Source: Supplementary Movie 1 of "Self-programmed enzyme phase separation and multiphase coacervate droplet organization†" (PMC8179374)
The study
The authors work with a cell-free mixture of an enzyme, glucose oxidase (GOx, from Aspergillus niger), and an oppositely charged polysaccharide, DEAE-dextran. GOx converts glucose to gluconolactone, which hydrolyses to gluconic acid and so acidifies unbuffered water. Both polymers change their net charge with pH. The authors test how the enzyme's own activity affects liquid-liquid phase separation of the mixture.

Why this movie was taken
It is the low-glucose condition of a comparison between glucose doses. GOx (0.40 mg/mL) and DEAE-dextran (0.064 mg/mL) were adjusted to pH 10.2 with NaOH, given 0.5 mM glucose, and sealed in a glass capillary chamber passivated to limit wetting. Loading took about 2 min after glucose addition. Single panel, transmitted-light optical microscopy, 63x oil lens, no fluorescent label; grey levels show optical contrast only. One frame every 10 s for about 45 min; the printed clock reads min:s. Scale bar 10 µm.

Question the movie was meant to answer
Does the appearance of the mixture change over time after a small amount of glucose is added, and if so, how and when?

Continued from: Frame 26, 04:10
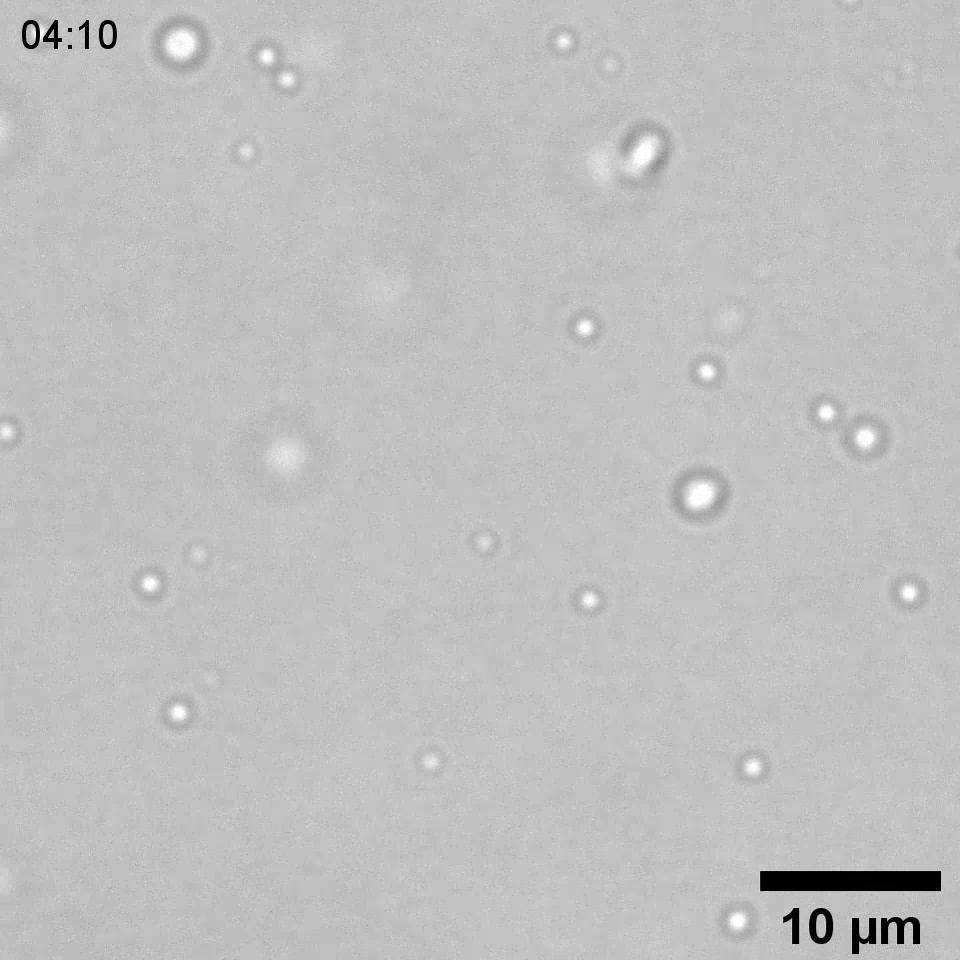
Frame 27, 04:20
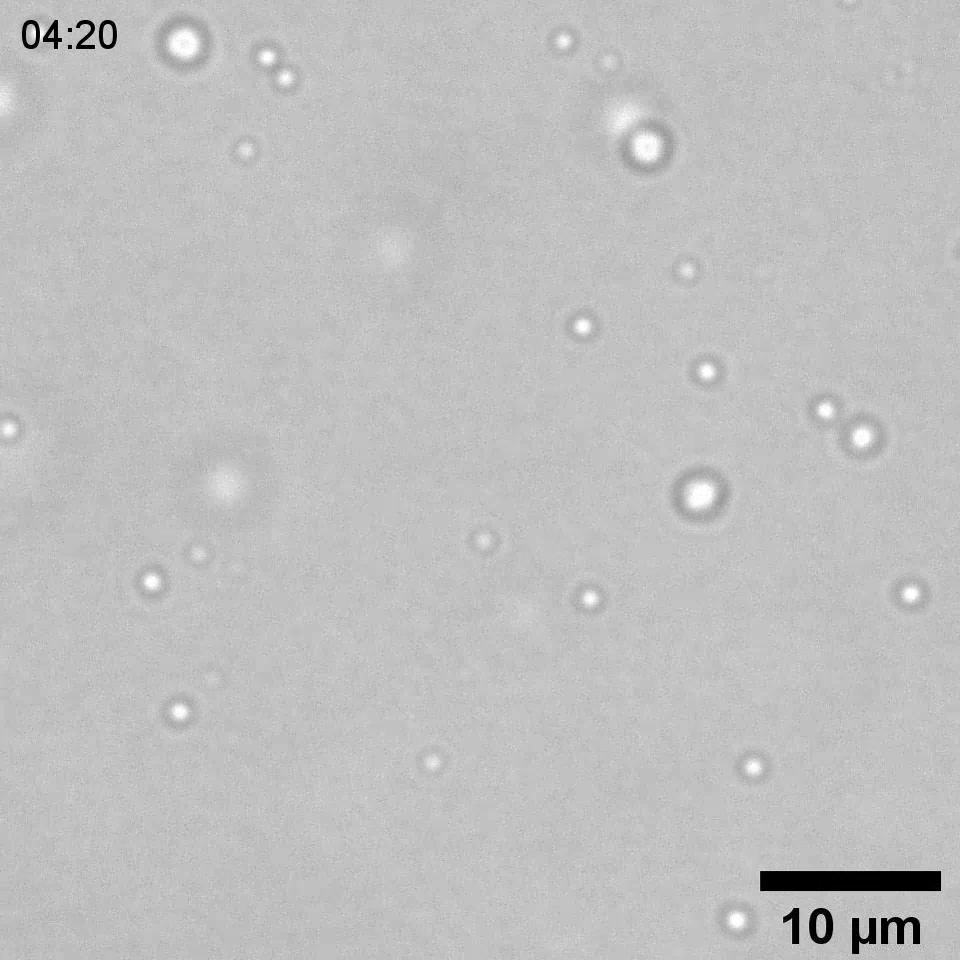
The large upper-right droplet of GOx and DEAE-dextran has probably coalesced with a small one: it is round again within 10 s of looking elongated, and it is now about a tenth wider than it was at 04:00, while the lower large droplet and small held ones keep their size. If it is near-spherical, that is roughly a quarter to a third more volume. A low-viscosity coacervate should round up under surface tension well within a frame interval, so fusion fits both the shape and the gain, whereas optical overlap with a passing droplet would leave no lasting gain. Its blurred neighbour was not the one absorbed: it has moved about 3 µm around it and remains at a different depth.

The lower droplet remains slightly oval, suggesting local pinning or an unresolved pair rather than one material state for all droplets. Other held droplets barely move, while free, blurred ones shift about 2-4 µm in different directions, as Brownian motion predicts. Apart from this fusion, nothing indicates net condensation or dissolution.

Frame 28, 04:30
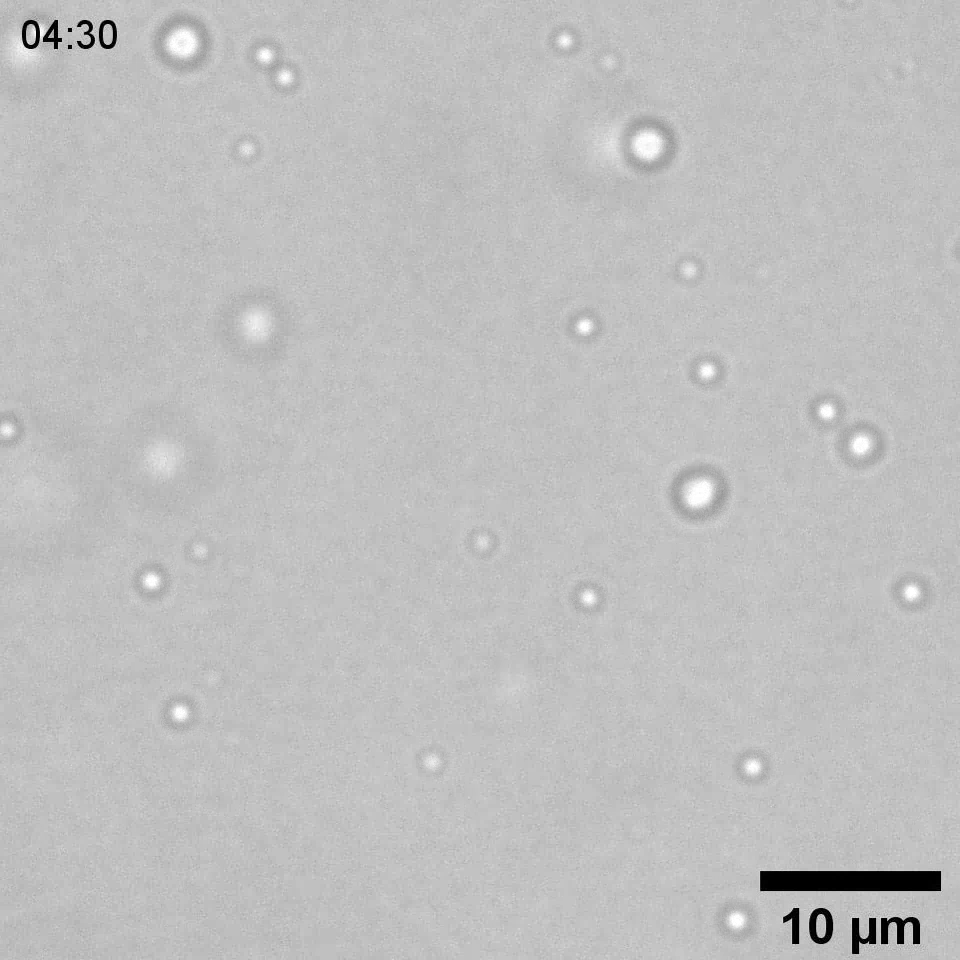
The two-phase state persists: surface-held GOx-DEAE-dextran droplets stay almost fixed while a few suspended ones wander above them. Most held droplets move no more than about 0.2 µm with no clear change in size. The larger of the close pair near the right edge shifts about 0.3 µm, perhaps wobbling on a loose attachment.

The large upper-right droplet stays round and keeps the extra width it gained at 04:10-04:20, so that gain was not a passing overlap; this strengthens coalescence with a small droplet. Its blurred neighbour moves about 2 µm to lie at its left and grows fainter, so it has probably drifted farther out of focus instead of docking.

Left of centre, a blurred droplet appears brighter and more compact where none was visible. Its nearest possible predecessors were 8-9 µm away, a long Brownian step, so arrival from another depth is plausible. The oval droplet still has not rounded.

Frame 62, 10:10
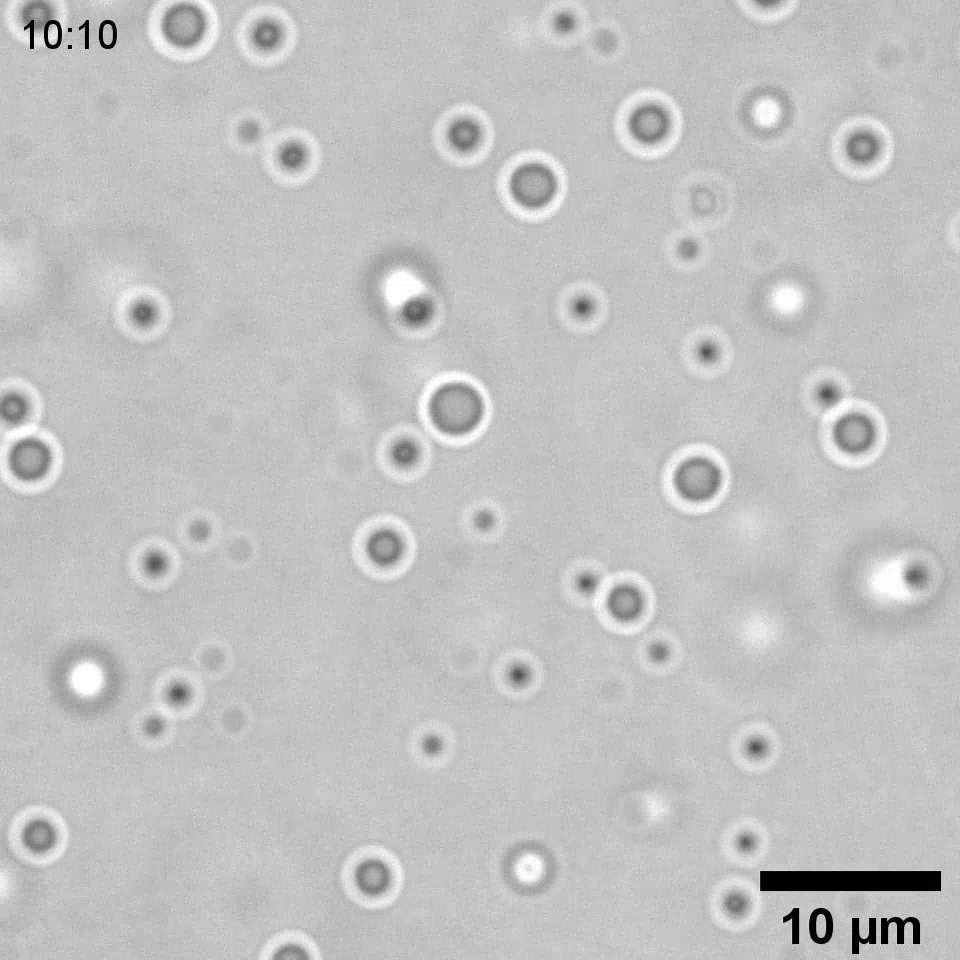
The dense GOx-DEAE-dextran phase keeps collecting at the chamber surface and is coarsening there, with no sign of redissolution, so pH has probably stayed inside the condensation window. Surface-held droplets have roughly doubled in number, while bright, blurred ones remain suspended. The switch to dark centres is a refocus.

Coalescence continues. The close upper-left pair, held side by side for minutes, becomes one round droplet between 08:20 and 08:30. In the close pair near the right edge, the larger member widens from about 1.8 to 2.3 µm between 09:30 and 09:40, as a suspended droplet that overlay its edge disappears; refocusing adds less than a tenth to most isolated droplets over the same step. Many of those show no clear growth, arguing against general new condensation onto them.

The largest droplet, about 3 µm, arrived within the last minute. Larger droplets should sink faster, so late large arrivals suggest fusion or growth in suspension.

In sharp focus at 08:10-09:30, the lower large droplet is nearly round but holds a streak ending in a dark point near its edge, recalling the uneven droplet of 00:30. It is probably liquid around an embedded particle, which weakens my gel-like reading.

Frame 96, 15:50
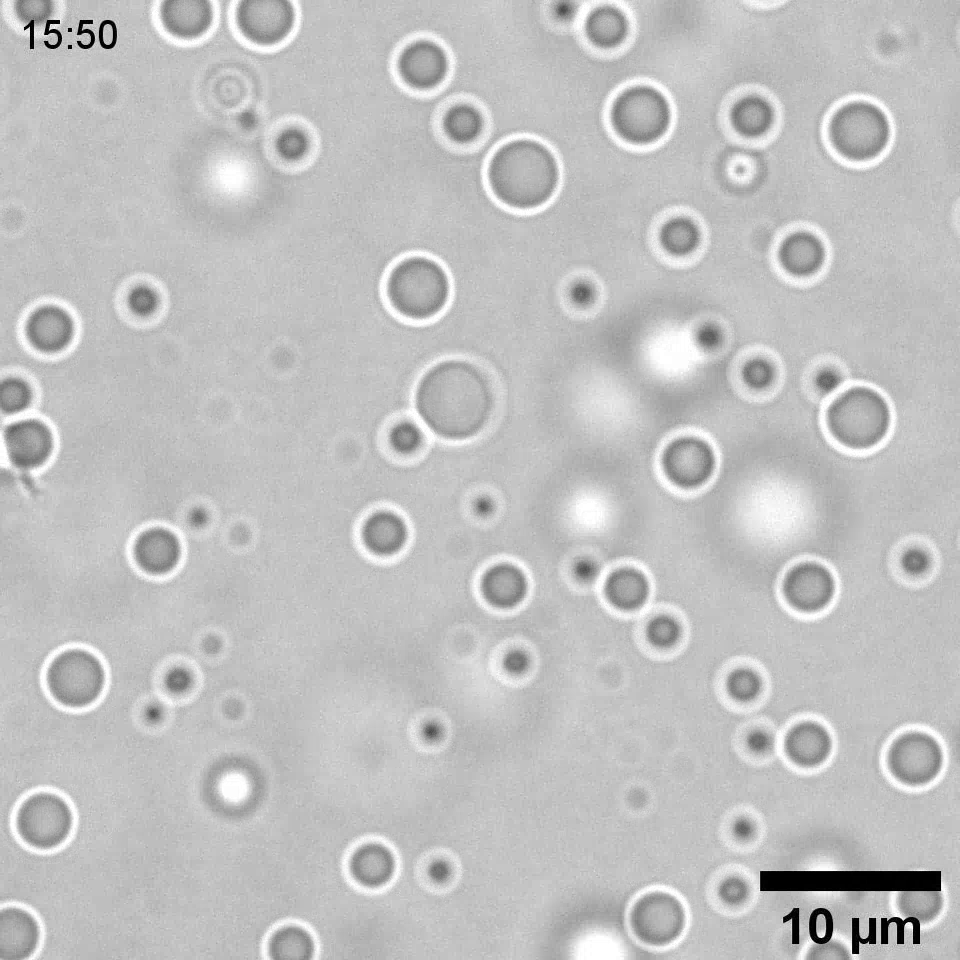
The surface-held GOx-DEAE-dextran droplets are coarsening in steps, mainly by taking up droplets that arrive from suspension. Beside the close pair near the right edge, an arrival of comparable size touches the larger member at 11:10, and at 11:20 they are one round droplet, widened from about 2.4 to 3.2 µm. Another lands against the large upper-right droplet and fuses with it between 10:30 and 10:40; the product is about 2.9 µm wide, close to the sum of the two volumes. One of the upper-central droplets changes little until a suspended droplet overlies its edge from 13:00; by 14:00 it is about 3.6 µm and round. Joining and rounding fit within 10 s, as expected for a low-viscosity liquid.

The largest droplet grows from about 3 to 4 µm, more than doubling in volume, while several small isolated ones barely change. That selectivity argues against general condensation, and shows no obvious Ostwald ripening, in which small droplets shrink to feed large ones.

Close neighbours already held at 10:10 mostly remain separate, so adhesion or a thin water film probably delays their fusion. New arrivals still land and nothing dissolves, so pH probably remains within the condensation window.

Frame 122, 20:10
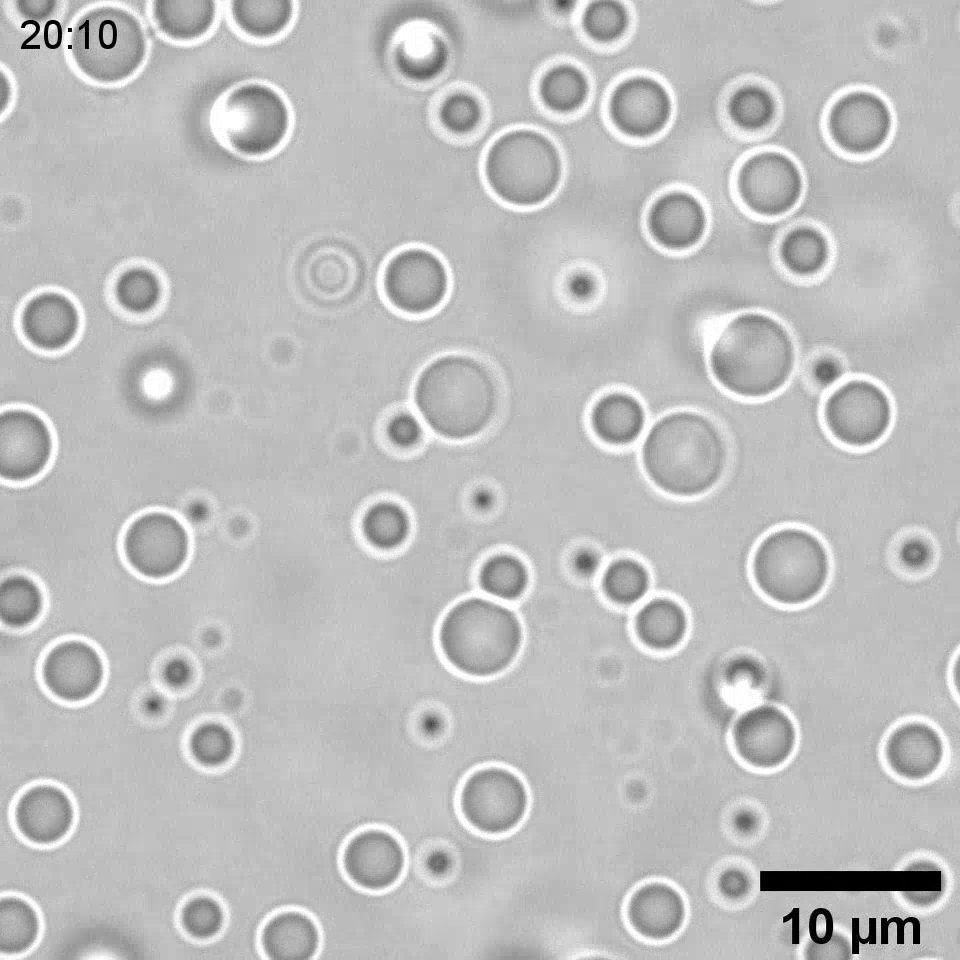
The dense GOx-DEAE-dextran phase behaves as a coalescing liquid, and one fusion is now caught in the act. Below centre, a fresh arrival lies between a held droplet and a suspended one at 18:00; at 18:10 they are a single pear-shaped body, and by 18:20 it is a round droplet about 4.2 µm wide. The suspended droplet is gone, and the product exceeds the 3.8 µm that the two in-focus droplets alone would give, so it probably joined too. Rounding within about 10 s means surface tension easily overcomes viscosity and adhesion here.

Surface fusion now adds to uptake elsewhere. Right of centre, a landed droplet and its held neighbour become one between 18:00 and 18:20, about 4 µm wide between their former positions, as expected if their volumes simply add. A touching pair at upper left merges by 17:20 and a long-standing pair at the left edge by 19:30. Suspended droplets still feed held ones: one right of centre is overlain at 18:40 and clearly larger by 19:40.

Other touching pairs persist for minutes, probably because pinning or a thin water film delays contact. Several small isolated droplets barely change, so existing condensate is mostly being redistributed. Nothing visibly dissolves; pH, though unmeasured, has probably stayed inside the condensation window.

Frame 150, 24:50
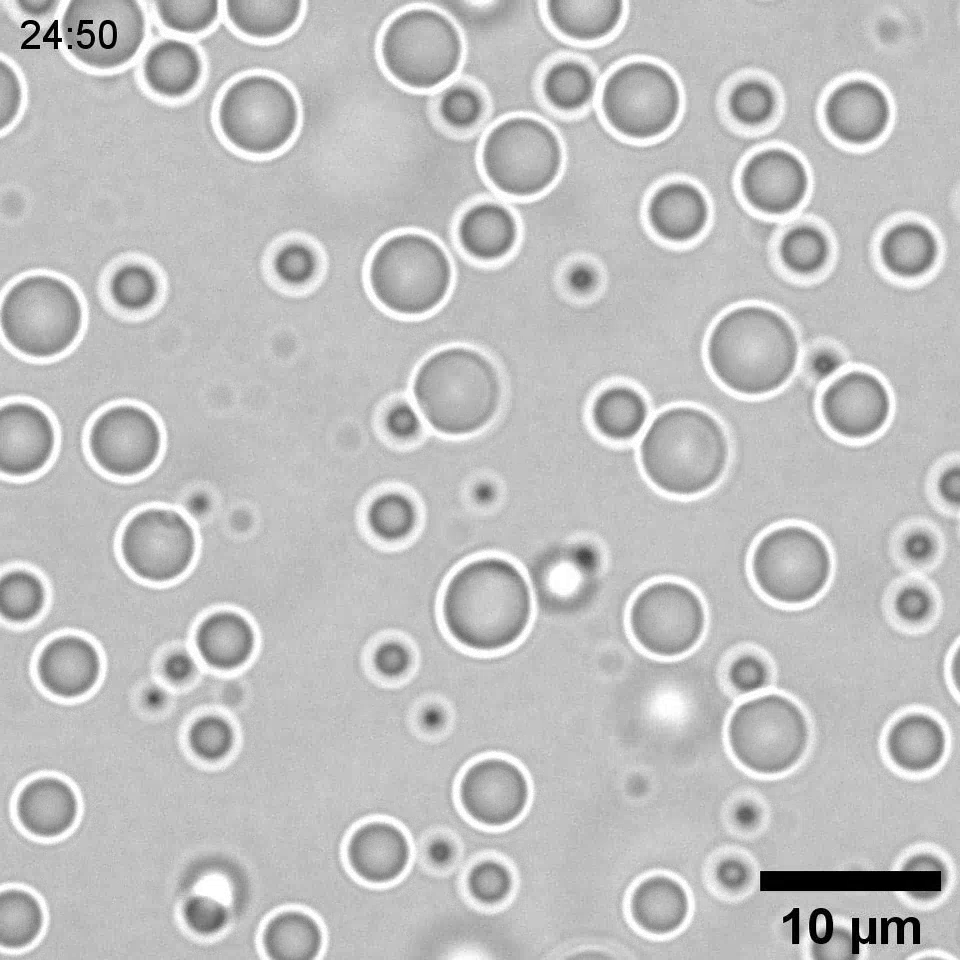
The dense GOx-DEAE-dextran phase keeps coarsening by coalescence, with droplets still arriving from suspension. Two touching pairs below centre merge, one between 20:50 and 21:00 and the other between 21:10 and 21:20. The first product is round, sits over one partner's site and is about 3.8 µm wide, more than the 3.3 µm the two volumes would give; a droplet just beside the pair at 20:50 is gone at the same moment, so it probably joined as well. The second, nearly 5 µm wide and between its partners' former positions, is still slightly oval more than 3 min later, probably because its base is pinned where they were attached: the liquid fuses quickly, but adhesion stops it relaxing fully.

Uptake from suspension also continues. The held droplet toward the lower right is overlapped by a suspended one at 22:30 and widens from about 3.3 to 4.2 µm between 22:50 and 23:00. Another arrival lands below the upper-central droplet by 22:30 and stays separate, and several older touching pairs persist, so contact alone does not guarantee fusion.

Isolated small droplets still show no step in size, arguing against Ostwald ripening and net dissolution. The mixture has probably not left its condensation window.

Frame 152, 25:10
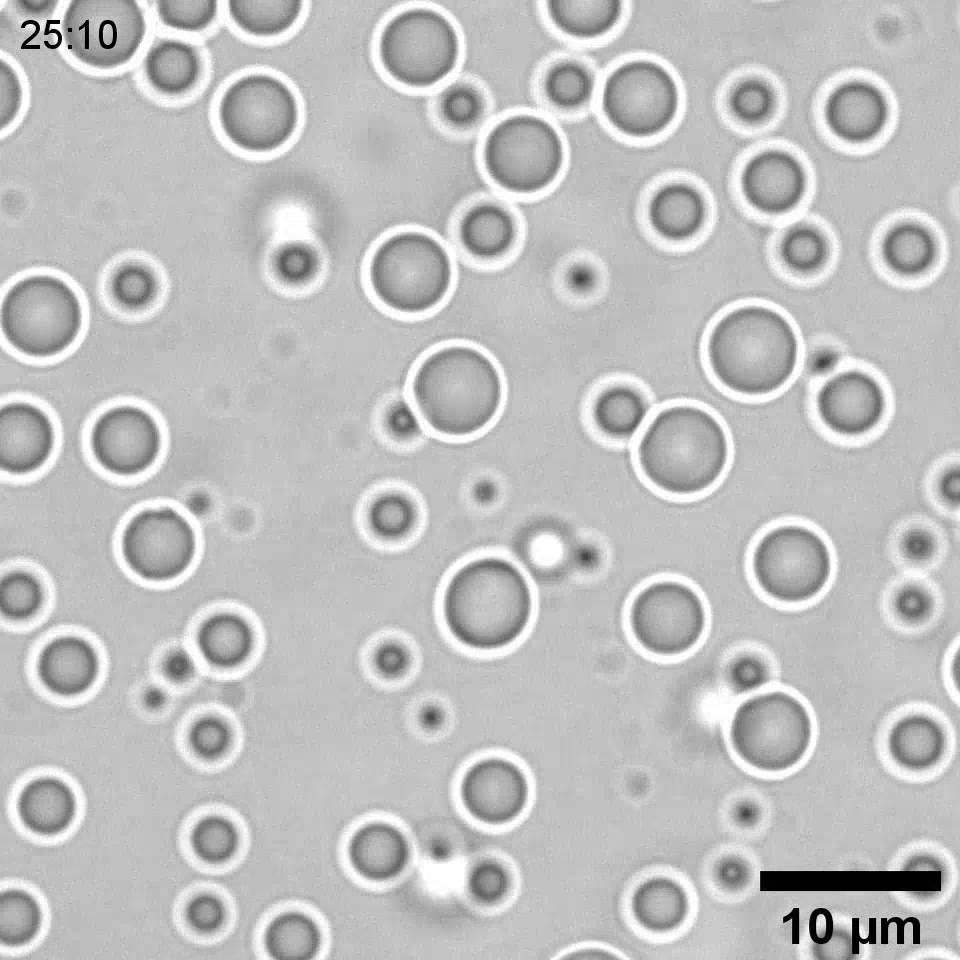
The surface layer of GOx-DEAE-dextran droplets gains a new member from suspension, this time caught almost directly. Toward the lower left, the suspended droplet that overlay a held one at 24:50 moves about 2.7 µm clear of it, changes focus by 25:00 and matches the held droplets by 25:10, settling beside its former neighbour without fusing. Overlap therefore does not commit two droplets to merge; they were probably at different depths. More may follow: one suspended droplet tightens from a broad haze as it approaches a small held droplet at upper left, and others wander 2-4 µm among held ones.

A brief refocus at 25:00 sharpens small droplets while large ones blur, as expected if all rest on the same surface and larger centres stand higher. In that plane the slightly oval droplet looks more elongated, which favours pinning at its base, although defocus could exaggerate it.

No held droplet clearly grows, fuses or dissolves, so this interval shows delivery rather than coarsening.

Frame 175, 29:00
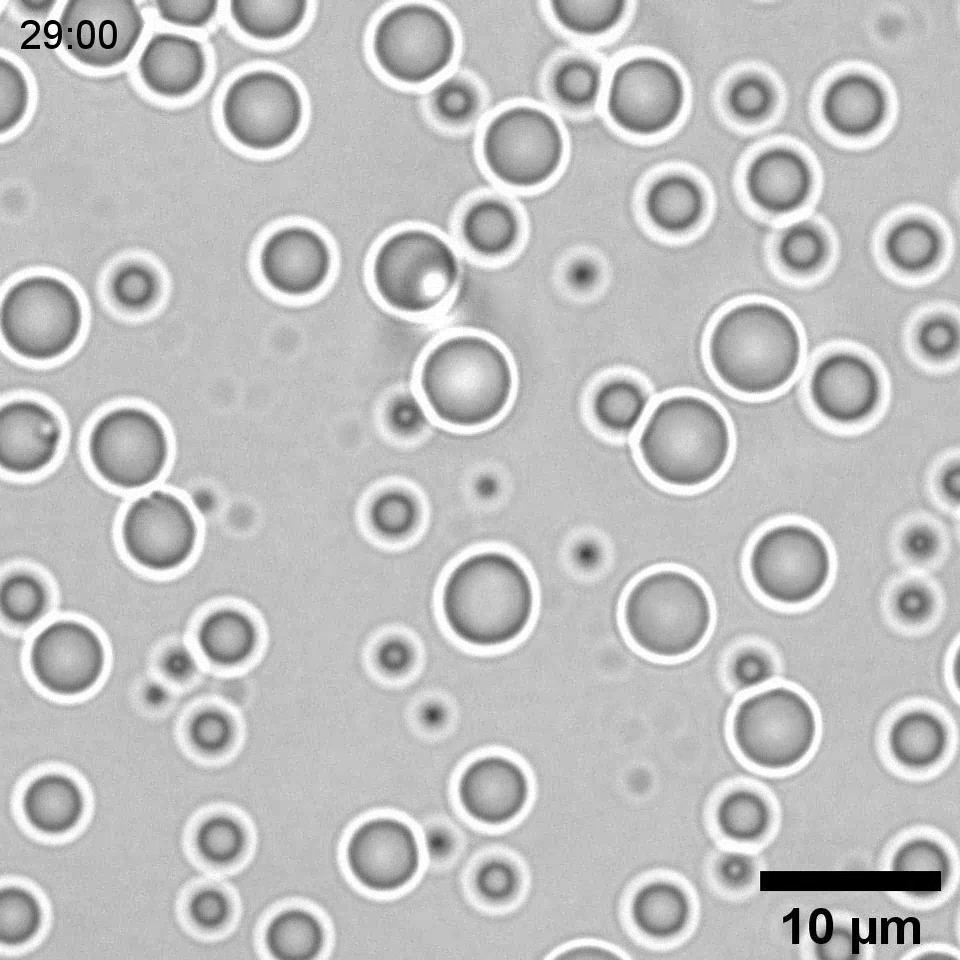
Held GOx-DEAE-dextran droplets are growing mainly by absorbing droplets that arrive from suspension. At upper left, the small held droplet widens from about 2.3 to 3.7 µm in two steps. It grows first after a suspended droplet overlies it at 25:50, then after another, touching both it and a larger neighbour at 27:40, disappears by 28:00. Only the smaller partner visibly enlarges, so contact time and film drainage, more than size, probably decide who fuses.

The close pair near the right edge, side by side for over 20 min, finally fuses between 25:10 and 25:20 into one nearly round droplet, with no arrival seen over it. Held contacts are therefore slow to open but not permanently blocked.

A small droplet at lower right, long unchanged, also nearly doubles in diameter at 28:00 after a faint droplet appears beside it. Small droplets therefore stay small for lack of encounters, not because they cannot grow. Unvisited ones still show no such steps, arguing against Ostwald ripening.

Growth and small shifts bring other held neighbours into contact, as on the left, without visible fusion. Nothing dissolves; glucose is probably largely spent, leaving a stable pH and mainly physical coarsening, though neither is measured.

